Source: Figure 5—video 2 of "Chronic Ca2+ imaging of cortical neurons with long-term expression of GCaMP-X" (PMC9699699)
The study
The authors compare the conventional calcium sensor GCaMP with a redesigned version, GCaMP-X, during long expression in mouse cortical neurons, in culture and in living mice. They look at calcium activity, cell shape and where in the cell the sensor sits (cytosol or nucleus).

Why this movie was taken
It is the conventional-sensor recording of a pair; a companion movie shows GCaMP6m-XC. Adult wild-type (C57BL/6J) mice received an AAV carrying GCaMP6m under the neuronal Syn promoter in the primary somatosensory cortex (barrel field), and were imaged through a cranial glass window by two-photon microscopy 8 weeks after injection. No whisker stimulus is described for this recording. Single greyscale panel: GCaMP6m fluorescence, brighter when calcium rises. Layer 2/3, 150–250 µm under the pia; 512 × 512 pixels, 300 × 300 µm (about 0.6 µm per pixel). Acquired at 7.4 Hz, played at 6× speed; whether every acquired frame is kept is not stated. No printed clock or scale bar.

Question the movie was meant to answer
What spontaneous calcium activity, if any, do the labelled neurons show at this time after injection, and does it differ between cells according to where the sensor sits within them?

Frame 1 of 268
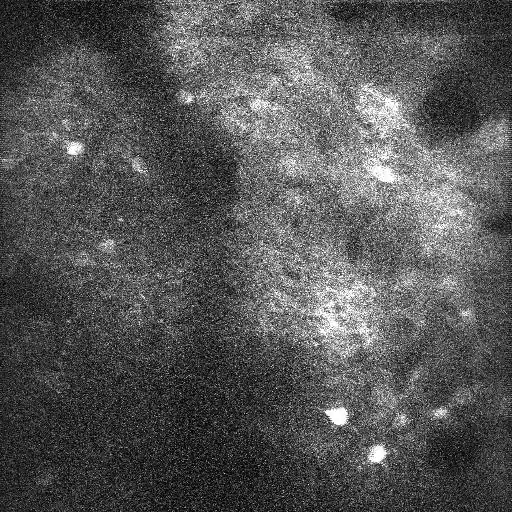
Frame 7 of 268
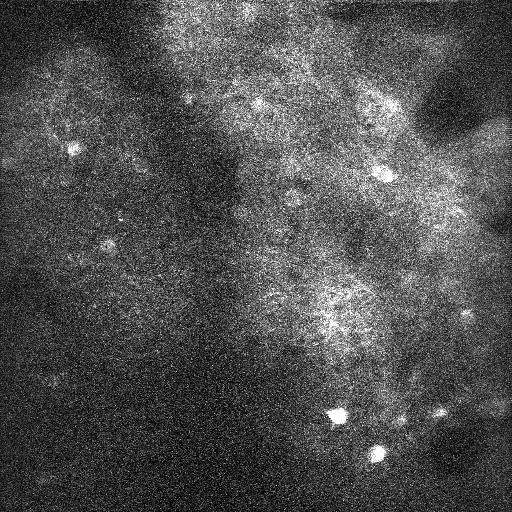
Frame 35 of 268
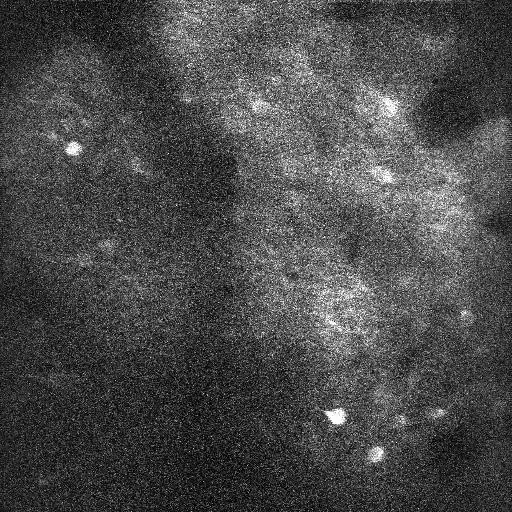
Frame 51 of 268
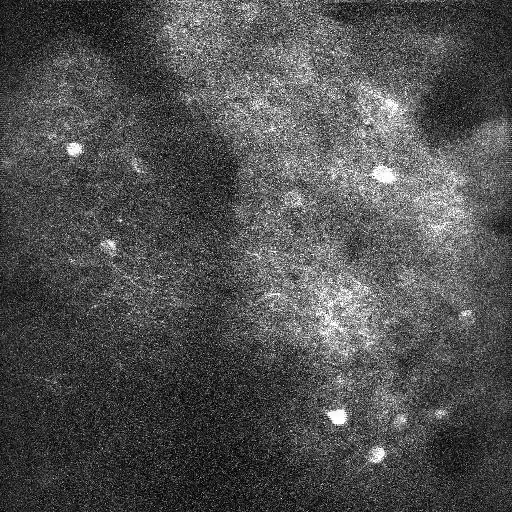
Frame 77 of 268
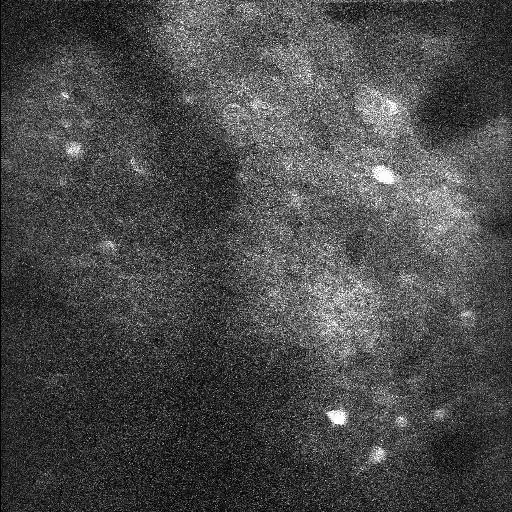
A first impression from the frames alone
The elongated soma alternates between a high and a low state, and the recording probably opens on the tail of an earlier high state. Seen: this soma is bright and filled at frames 1-8, patchy and dim at 16-35, bright at 39-92, falling at 100-123, dim at 125-168 and bright again from 178, with a sag at 214-237, a recovery by 243-257 and a weakening at 263-268. The notes count two plateaus, but the bright start followed by a fall makes a third high state likely. Established: a GCaMP6m transient after a brief burst fades over about a second, so states lasting several seconds need sustained calcium entry, slow removal or slow sensor release. Inference: returning to a similar bright profile suggests a two-state cell (plateau firing, L-type channel or store-driven calcium, or a sensor-loaded cell with poor clearance) more than random firing. Focus drift may explain the sag and recovery, but less easily all of the large state changes.

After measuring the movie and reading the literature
One filled neuron drifts slowly, without switching states
In mouse cortex 8 weeks after sensor delivery, one sensor-filled neuron brightens and dims over seconds and two of its dendrites rise and fall with it, so the slow changes are probably real calcium changes in the cell, but there is no good evidence that it switches between two fixed levels.

What cannot be tested here comes first: the movie has no red reference, no electrical recording and one cell of interest, so cause is inferred.

Eight weeks after AAV delivery of GCaMP6m, one elongated, sensor-filled neuron in barrel cortex changes brightness over seconds. The first reader saw two alternating states and an opening on the tail of an earlier high state. The slow changes are real; the two states and the earlier high state are not supported.

After registration and neuropil subtraction the soma rises at frames 35-40, stays up until about 94, ramps down, lies low at 110-168, then rises again with dips at 190 and 237. The longest of five episodes lasts 7.7 s at half height if every frame was kept; the others last 0.9-2.6 s. It is the slowest of 17 automatic regions in this movie.

Levels look graded. The middle third of the range holds 37% of frames, and slow random surrogates often pass the same mixture test; another bimodality index is borderline, and five episodes cannot settle it. The bright opening is shared: 10 of 10 measured somata and the neuropil dim over the first 20-30 frames, and the soma outline differs in frames 1-8.

The most useful result is in the dendrites. Two of two segments rise with the soma in five of five episodes, and in both halves of the movie separately. Random neuropil lines never exceed r=0.22; lines at the same distance in other directions do not follow the soma, so its glow is not the cause; pixels chosen in one half predict the other at r=0.61. This, with a stable outline after the opening, argues against focus drift and against slow nuclear clearance as the sole cause. The soma trails the dendrites by 2-3 frames. The match is not perfect: during the dip at 190 and the sag at 216-240 the two dendrites disagree.

Seen: cell-wide slow fluorescence. Inferred: sustained calcium entry, most simply variable firing. Untested: cell type, spikes, channels.

In the GCaMP6m-XC movie most measured events last 2-4 s, one 5 s. In the culture movie several bright somata outlast neurites. Neither repeats the finding.

The source paper already reports wider, slower events in nucleus-filled neurons and plots a seconds-long hump. If calcium reflects firing, its legend that such cells 'barely fired' is too strong for this one. What is left as new is the dendrites of one cell: a further case of a reported kind. Longer recording with a red reference and cell-attached electrodes would decide.

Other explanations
1. Two-state switch (plateau potential, L-type or store calcium): about 10%. For: one quick rise (0.7 s, frames 35-40), a long low stretch, borderline bimodality coefficient. Against: filled middle levels, ramped decline, mixture test. Five episodes cannot exclude it.
2. Slow sensor release or trapped nuclear calcium as main cause: about 10%. For: filled soma, small soma lag, slower off rates in the paper. Against: 5 of 5 episodes are also seen in dendrites.
3. Axial drift: about 5% for the main changes, likelier in frames 1-8. Against: centroid stable to about 0.8 px after frame 20; texture correlation high-low 0.963 against 0.971-0.976 within; other somata do not move with it (r -0.17 to 0.43). Against my reading: the texture match is very slightly lower between epochs, and one small image component tracks the trace (r=-0.6); without a red channel small focus effects remain possible.
4. Interneuron with tonic variable firing (a form of the best explanation): cannot tell; no identity marker. PV and VIP cells in layer 2/3 barrel cortex fire at 15.7 and 9.4 Hz at baseline.
5. Shared network or arousal drive: possible. Residual trace correlates with one distant neuropil patch (0.42, p=0.009) and one other soma (0.41), both chosen after seeing the map.

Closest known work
Nearest, opened: PMC9699699 (source). Same: slow, wide events in nucleus-filled GCaMP6m neurons in vivo. Left as new: two dendrites of one filled cell following the soma through five episodes.
PMC5904127 (opened): GCaMP disturbs L-type channels and enters nuclei; passages read contain no in vivo slow states.
PMC11265795 (opened): Syn-AAV GCaMP gives travelling hippocampal microwaves, none in neocortex; group events, not one cell.
PMC4850419 (opened): tonic PV and VIP firing in layer 2/3 barrel cortex; electrical only.
PMC2262942 (opened, no nuclear passage found).
PMC5604087 (abstract only): epileptiform events in GCaMP6 transgenic mice.
PMC3777791, PMC2858873: not available.

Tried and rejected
Two levels by mixture models: BIC rejects one Gaussian (and prefers three), but equally slow surrogates often do the same. Bright opening as a prior high state: rejected. Clipping as the source of plateaus: censored fit keeps the shape. Drift: rejected for the main changes. Soma glow or circular choice of dendrite pixels: tested by radial lines and split-half selection, rejected. The dim core in the high-minus-low image is a clipped patch. A check failed on an indexing error; rerun as a check. Literature searches gave nothing closer than the source.

